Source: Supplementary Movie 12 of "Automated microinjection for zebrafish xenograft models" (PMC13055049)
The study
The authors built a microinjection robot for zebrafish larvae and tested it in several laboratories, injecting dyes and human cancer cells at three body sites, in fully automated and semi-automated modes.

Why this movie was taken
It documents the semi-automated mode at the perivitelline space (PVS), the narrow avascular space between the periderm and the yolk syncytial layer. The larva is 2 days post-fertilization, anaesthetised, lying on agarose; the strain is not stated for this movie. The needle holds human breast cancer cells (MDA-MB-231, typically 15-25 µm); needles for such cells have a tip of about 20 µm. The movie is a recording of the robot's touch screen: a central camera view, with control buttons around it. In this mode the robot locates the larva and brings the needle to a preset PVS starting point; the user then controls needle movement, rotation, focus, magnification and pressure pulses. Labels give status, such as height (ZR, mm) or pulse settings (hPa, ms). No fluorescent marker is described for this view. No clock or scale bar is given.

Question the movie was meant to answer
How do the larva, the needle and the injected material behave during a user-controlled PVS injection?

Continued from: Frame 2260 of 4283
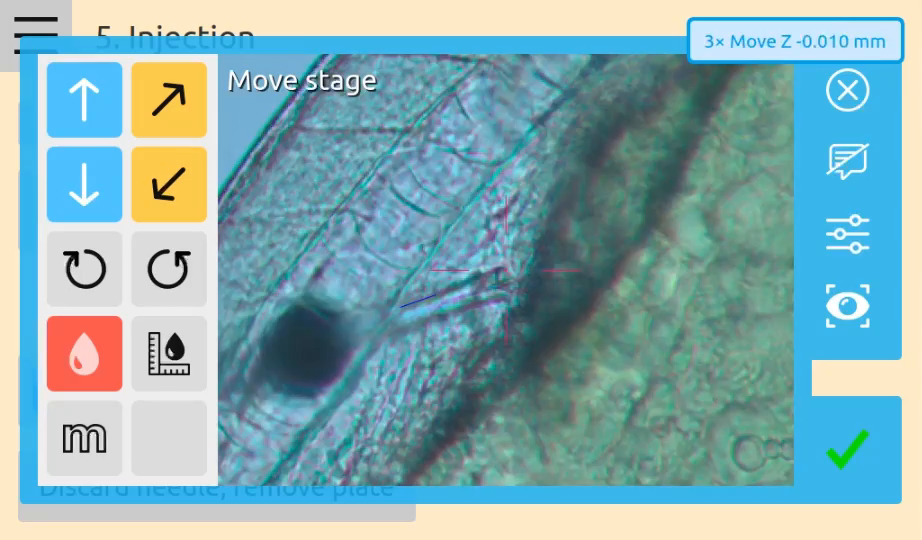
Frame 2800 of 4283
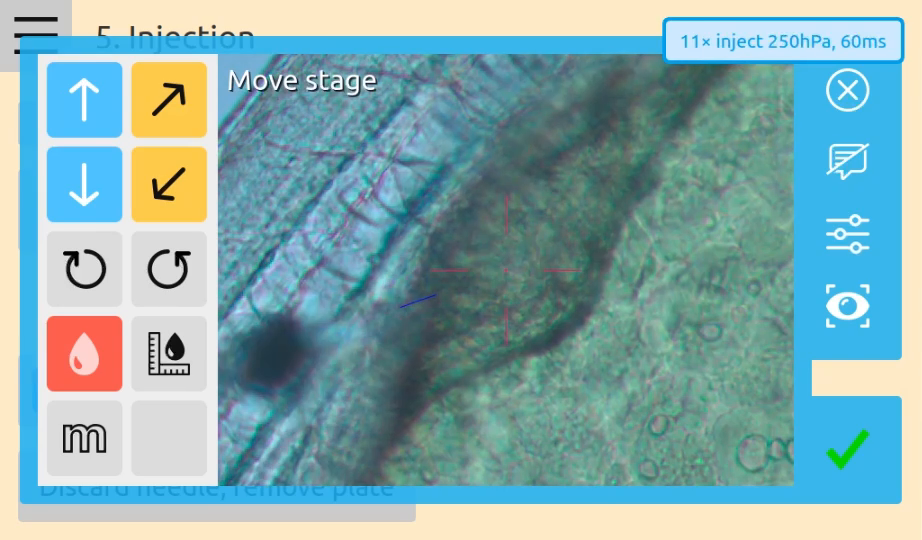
The needle has probably broken into this second larva, which then receives its graft. A few frames after the last downward step, with no new command shown, the wedge and nearby tissue spring back along the shaft and cover the tip. Tissue at the tip moves far while the distant yolk hardly moves. Such a delayed, local recoil is what skin held under tension should do when it tears, as in the first larva; the hole itself is not resolved.

Three upward steps follow, then a few 250 hPa, 60 ms pulses separated by small downward steps, and finally an unbroken run of eleven. The wedge swells into a broad, granular pocket, most likely the perivitelline space filling with cell suspension. The outward growth is front-loaded: the yolk-facing edge jumps at the first pulse of the run, advances a little more, and hardly moves over the last three. Later material probably fills the pocket in depth or packs it more densely; weaker ejection or backflow is also possible.

Yolk globules farther from the pocket stay in place, so the bulge indents the yolk locally. The notochord stays straight, and no plume suggests yolk rupture. Individual tumour cells remain unresolved.

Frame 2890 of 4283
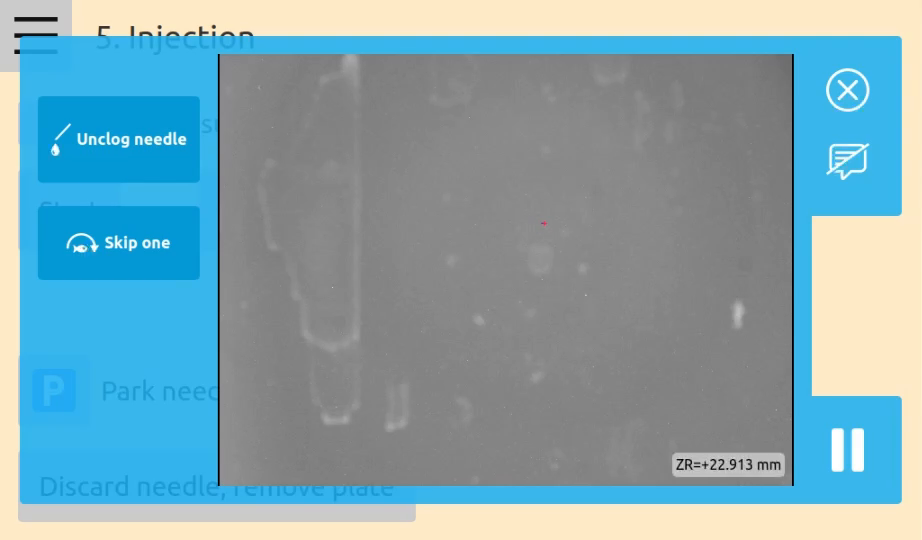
The second larva's pocket holds its volume once the pulses stop, so the injected suspension is probably retained between periderm and yolk surface, at least briefly. Over about 30 frames with the count still at 11, the rounded yolk-facing edge neither advances nor clearly recoils, and the granular filling, notochord walls and nearby yolk globules stay in place. That argues against rapid backflow, delayed yolk rupture or a muscle response. The dark disc beside the notochord also persists, so the needle is probably still in position and may be plugging its own hole; this is not yet a test of wound sealing.

The needle then leaves the animal. After a black cut it stands over a tissue-free field at the left-hand plate position, and the dark view there shows the same ring-like outlines and bright spot as after the first injection, which supports fixed droplets or residue over anything from a larva. The interval ends in an overview, labelled +22.913 mm, with no recognisable larva; its pale-rimmed, tapering outline is probably liquid or agarose relief. Withdrawal itself is not seen, so leakage afterwards and the survival of the tumour cells remain unknown. The offered unclogging option is not evidence of a clog.

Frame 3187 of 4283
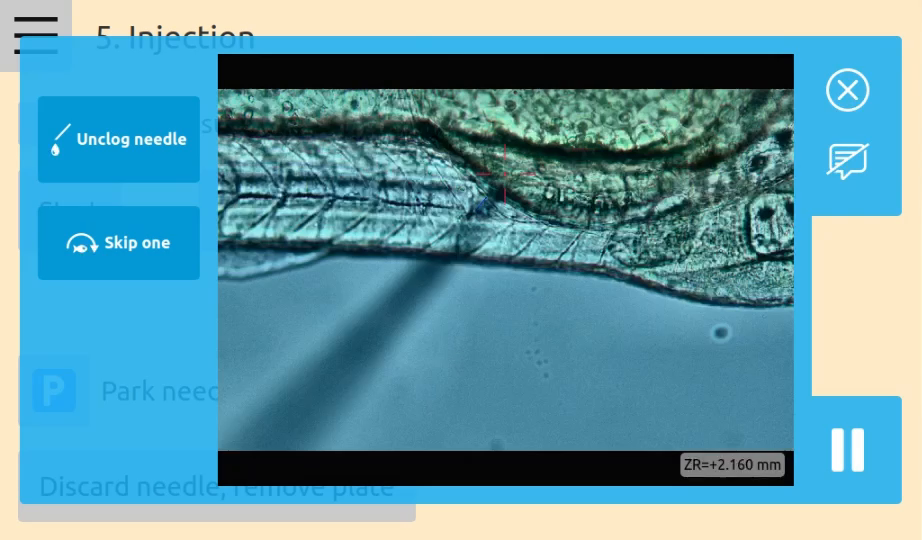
The robot has probably brought up a third host, now being readied for grafting. The overview shows a whole larva lying on its side in a wide pool of liquid, with eye, rounded yolk and tail. After a tissue-free view of the needle, tissue comes into focus as the label falls from about +2.23 to +2.08 mm and is then viewed at +2.160 mm, far above the roughly +1.4 mm of the first two animals. A revisit is not strictly excluded, but neither earlier pool looked like this one and no graft pocket is present.

The wider view gives this larva an orientation: two dark spots in a rounded capsule are probably the otoliths of an otic vesicle, which marks the head end. Behind it, oblique septa divide the trunk muscle, and the dorsal fin fold starts farther tailward.

The needle's blurred shadow crosses from the dorsal side toward a granular wedge between two dark bands. The wedge lies beside the yolk and runs forward toward the ear, but the needle points at its tailward end, several muscle blocks behind the ear. The wedge may hold the pectoral fin bud, flank tissue or yolk-edge folds. Its granularity alone is not evidence of graft, and no pulse has been shown here.

The trunk stays still, and its later sharper contrast probably reflects lighting. No dimple, puncture or cell release is visible.

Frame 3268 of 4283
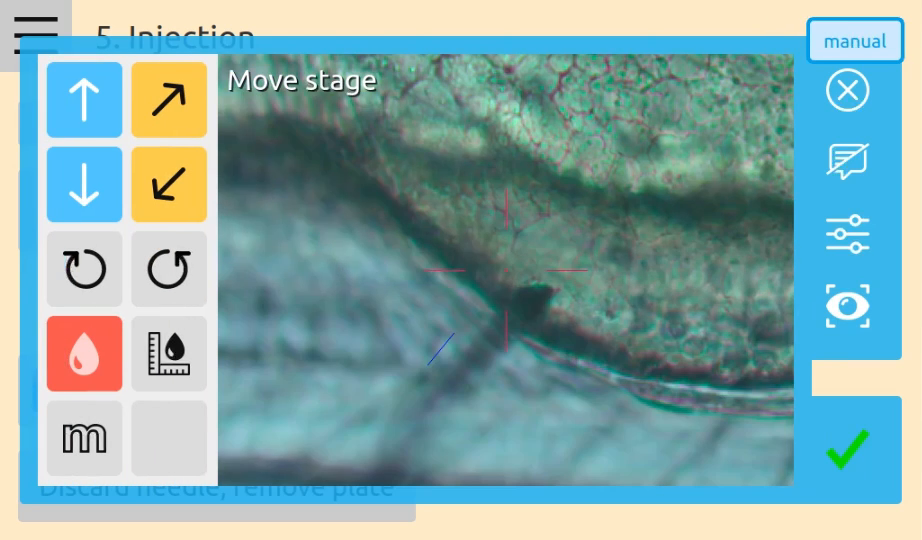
The needle is descending onto this larva's flank and has probably just met a surface, either the liquid film or the periderm. As "Auto-touch" lowers the label from +2.190 to +2.120 mm, the tip stays sharp over featureless tissue, again fitting a needle and focus that move together. Around the handover to manual, a bright spot and a dark patch appear right at the tip. So local a change suggests a meniscus or dimple bending light there, although the defocused trunk-yolk border could add shadow.

Refocusing then places the needle's dark, blunt end at the trunk-yolk border, on the edge of the granular wedge. Thin polygonal outlines now cross both the yolk and parts of the wedge. That continuity suits borders between flat periderm cells, as in the second larva, with yolk globules probably lying beneath. The trunk is out of focus, so the sharp surface lies at another depth.

No tearing, yolk leakage or graft release is visible; the periderm has not demonstrably been pierced.

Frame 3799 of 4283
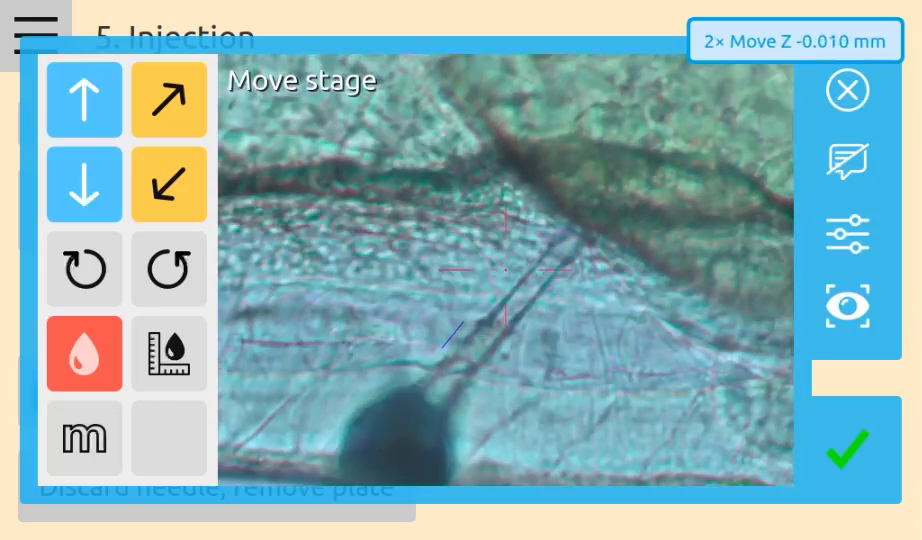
The needle is pressing into this larva's flank, and its surface, probably the periderm, appears to be stretching before or around entry. During close to thirty downward 0.010 mm steps, broken by upward refocusing, the blurred shaft sharpens into an open tube. Its tip advances toward the trunk-yolk border, quickly at first and then slowly. Fine lines converge on the tip and fan out over the adjacent trunk, as expected if a thin epithelium puckers under a point load.

The dark disc moves back along the shaft and enlarges, ending well behind those lines. This separation favours the disc being a liquid meniscus and the fan marking skin contact, as in the first two larvae.

Later the fan softens while a cobbled tissue texture beside the tip sharpens. Puncture could have relieved the tension, but refocusing explains this more simply, because the fan returns when the focus is raised again and no abrupt recoil is evident. The wedge narrows near the tip, through compression or changing focal level. The trunk stays straight, and no yolk plume or graft pocket appears.

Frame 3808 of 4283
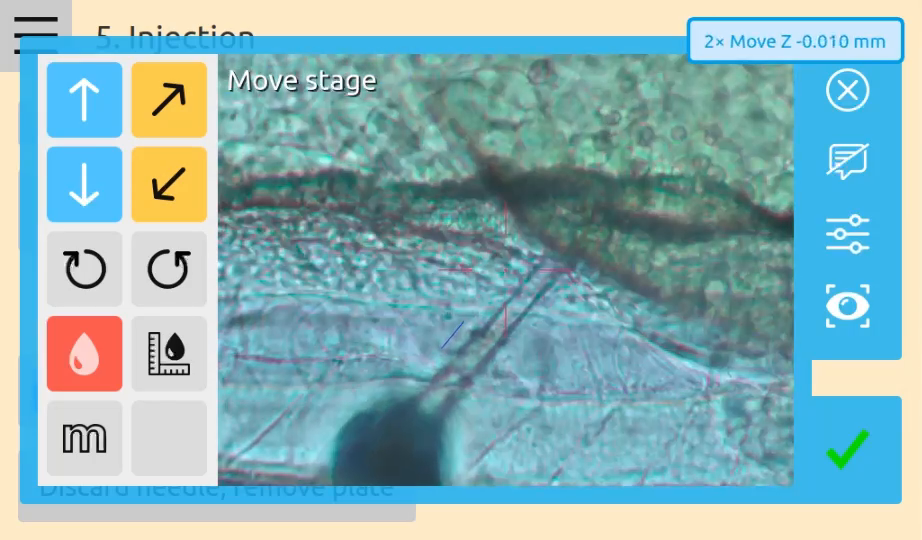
The tissue at the trunk-yolk border springs back along the needle, most likely because the tip has broken through the periderm and released its load. The apex of the granular wedge and the nearby yolk shift back about three times as far as the shaft and the more distant trunk, which move together by a small amount. The visible end of the needle shortens and fades against the wedge, as if tissue now covers the tip. The change is abrupt, within about six frames, too fast for cell rearrangement and too localised for a body twitch.

A needle withdrawal letting the flank recover elastically would look similar, but the display still shows the second downward step and no upward command. The first two larvae recoiled in the same way before their pockets filled, so puncture is favoured, although the hole is not seen. Refocusing also contributes: rounded yolk bodies sharpen, supporting globules beneath the polygonal surface pattern.

Fine lines still fan across the trunk beside the shaft, so some skin tension may remain. No pulse label, graft pocket or yolk plume is visible.

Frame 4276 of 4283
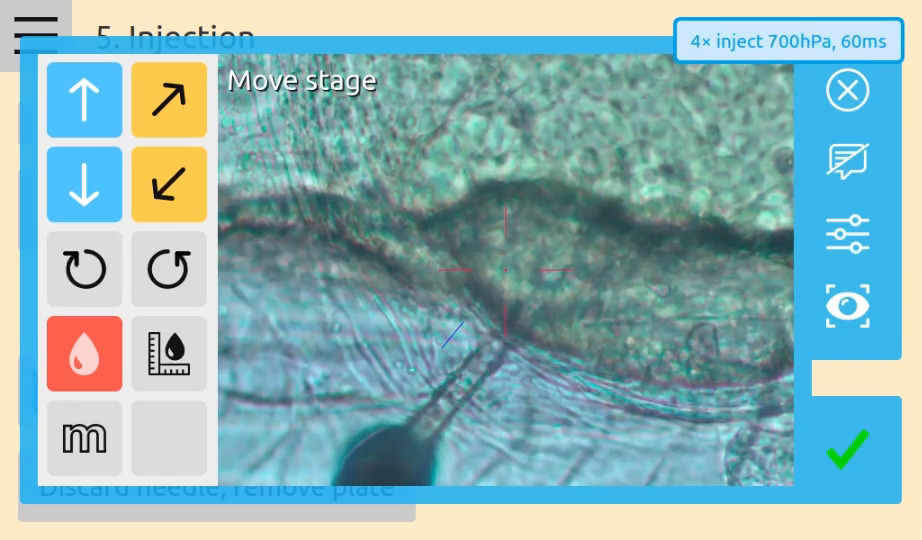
The third larva is now probably receiving its graft. The whole view, needle included, first drifts a little farther dorsally with no command shown, then more during upward 0.010 mm steps that back the tip off. Fine lines fan from the tip across the trunk and out over the nearby yolk, as if skin gripping the shaft were being pulled taut. This fits a needle already through the skin, so it supports the puncture reading.

Pulses of 700 hPa, 60 ms are at first given one at a time between upward steps, then in runs of six and four. The wedge broadens and its yolk-facing edge advances step by step, up to the last pulses, into a rounded bulge. During the runs the tip and fan lines stay nearly fixed, so focus or stage movement alone cannot explain this. The suspension is probably filling the perivitelline space and indenting the softer yolk while the trunk holds. Higher pressure could be overcoming resistance in the needle or pocket, but neither is measured.

Pale rounded patches appear inside, but individual tumour cells are not resolved. No yolk plume is visible; retention after withdrawal remains untested.

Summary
The system is a human tumour graft placed in a living host. The needle must cross the thin periderm of an anaesthetised larva and deliver MDA-MB-231 cells above the yolk without rupturing it. No clock is given, so times are frame numbers. Three hosts appear in turn; the first two are different animals on one plate, and the third probably is another.

In each, the needle pressed into the trunk-yolk border over 0.2-0.3 mm of user-controlled descent while the skin puckered or bent around it. The flank then sprang back over the tip within a few frames (about 721-737, 2257-2265 and 3801-3809), most likely at puncture. After small upward steps, pulses of 250 hPa (first and second larva) or 700 hPa (third) filled a pocket with granular material (by frames 1162, 2800 and 4276). The second pocket held its size briefly before the view changed.

Each pocket bulged toward the yolk without visible yolk leakage. The trunk stayed straight, and no active escape response was seen.

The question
The movie answers this partly. The larvae behave as passive, deformable hosts: stage movements shift them whole (1747), skin lines converge on the tip under load (617, 3617), and the flank recoils locally when the load is released (737, 2265, 3809). Needle and focus descend together during automatic approach (1639, 3268), then in 0.010 mm steps under the user. A dark disc that slides back along the shaft is most likely the liquid meniscus and not the tip or a wound. The injected material forms a bounded, granular pocket between trunk and yolk that grows with pulses (1162, 2800, 4276).

Puncture is inferred from the recoil and from the filling that follows; the hole itself is not resolved. The layers bounding the pocket and individual tumour cells are not resolved either, so perivitelline placement and cell number remain probable or unknown. Between animals the needle visits a left-hand plate. Withdrawal, wound sealing, later retention and survival are not shown here, although the study's companion reconstruction shows labelled cells held in a patch over the yolk after such an injection.

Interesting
1. Pocket growth was front-loaded in the first and second larvae: the yolk-facing edge made most of its advance in the early pulses, then almost stopped. The third, filled at higher pressure between upward steps, kept advancing to the end. Tissue tension may rise as the space fills, but depth filling, backflow or partial clogging could look similar. I am fairly sure of the pattern and unsure of its cause. Pocket volume and pressure could be measured with labelled suspension and side-view imaging.

2. Fine lines spread from the tip across trunk and yolk in the third larva, from about frame 3421, and were prominent again during injection (4031-4276). The periderm may carry point loads over many cells. Skin folding is likely; its layer is uncertain. A periderm membrane reporter could map strain, and later, barrier repair.

3. The skin gave way suddenly in all three larvae, and in the second it did so a few frames after the last step, with the needle commanded to stay still. That suggests a sheet that creeps under load before tearing, so puncture would depend on time as well as depth. In the study's automatic PVS movie the robot also reported puncture after about 0.26 mm of descent and then raised the needle before injecting. Three animals are too few to test this; varying the dwell time at fixed depth would.

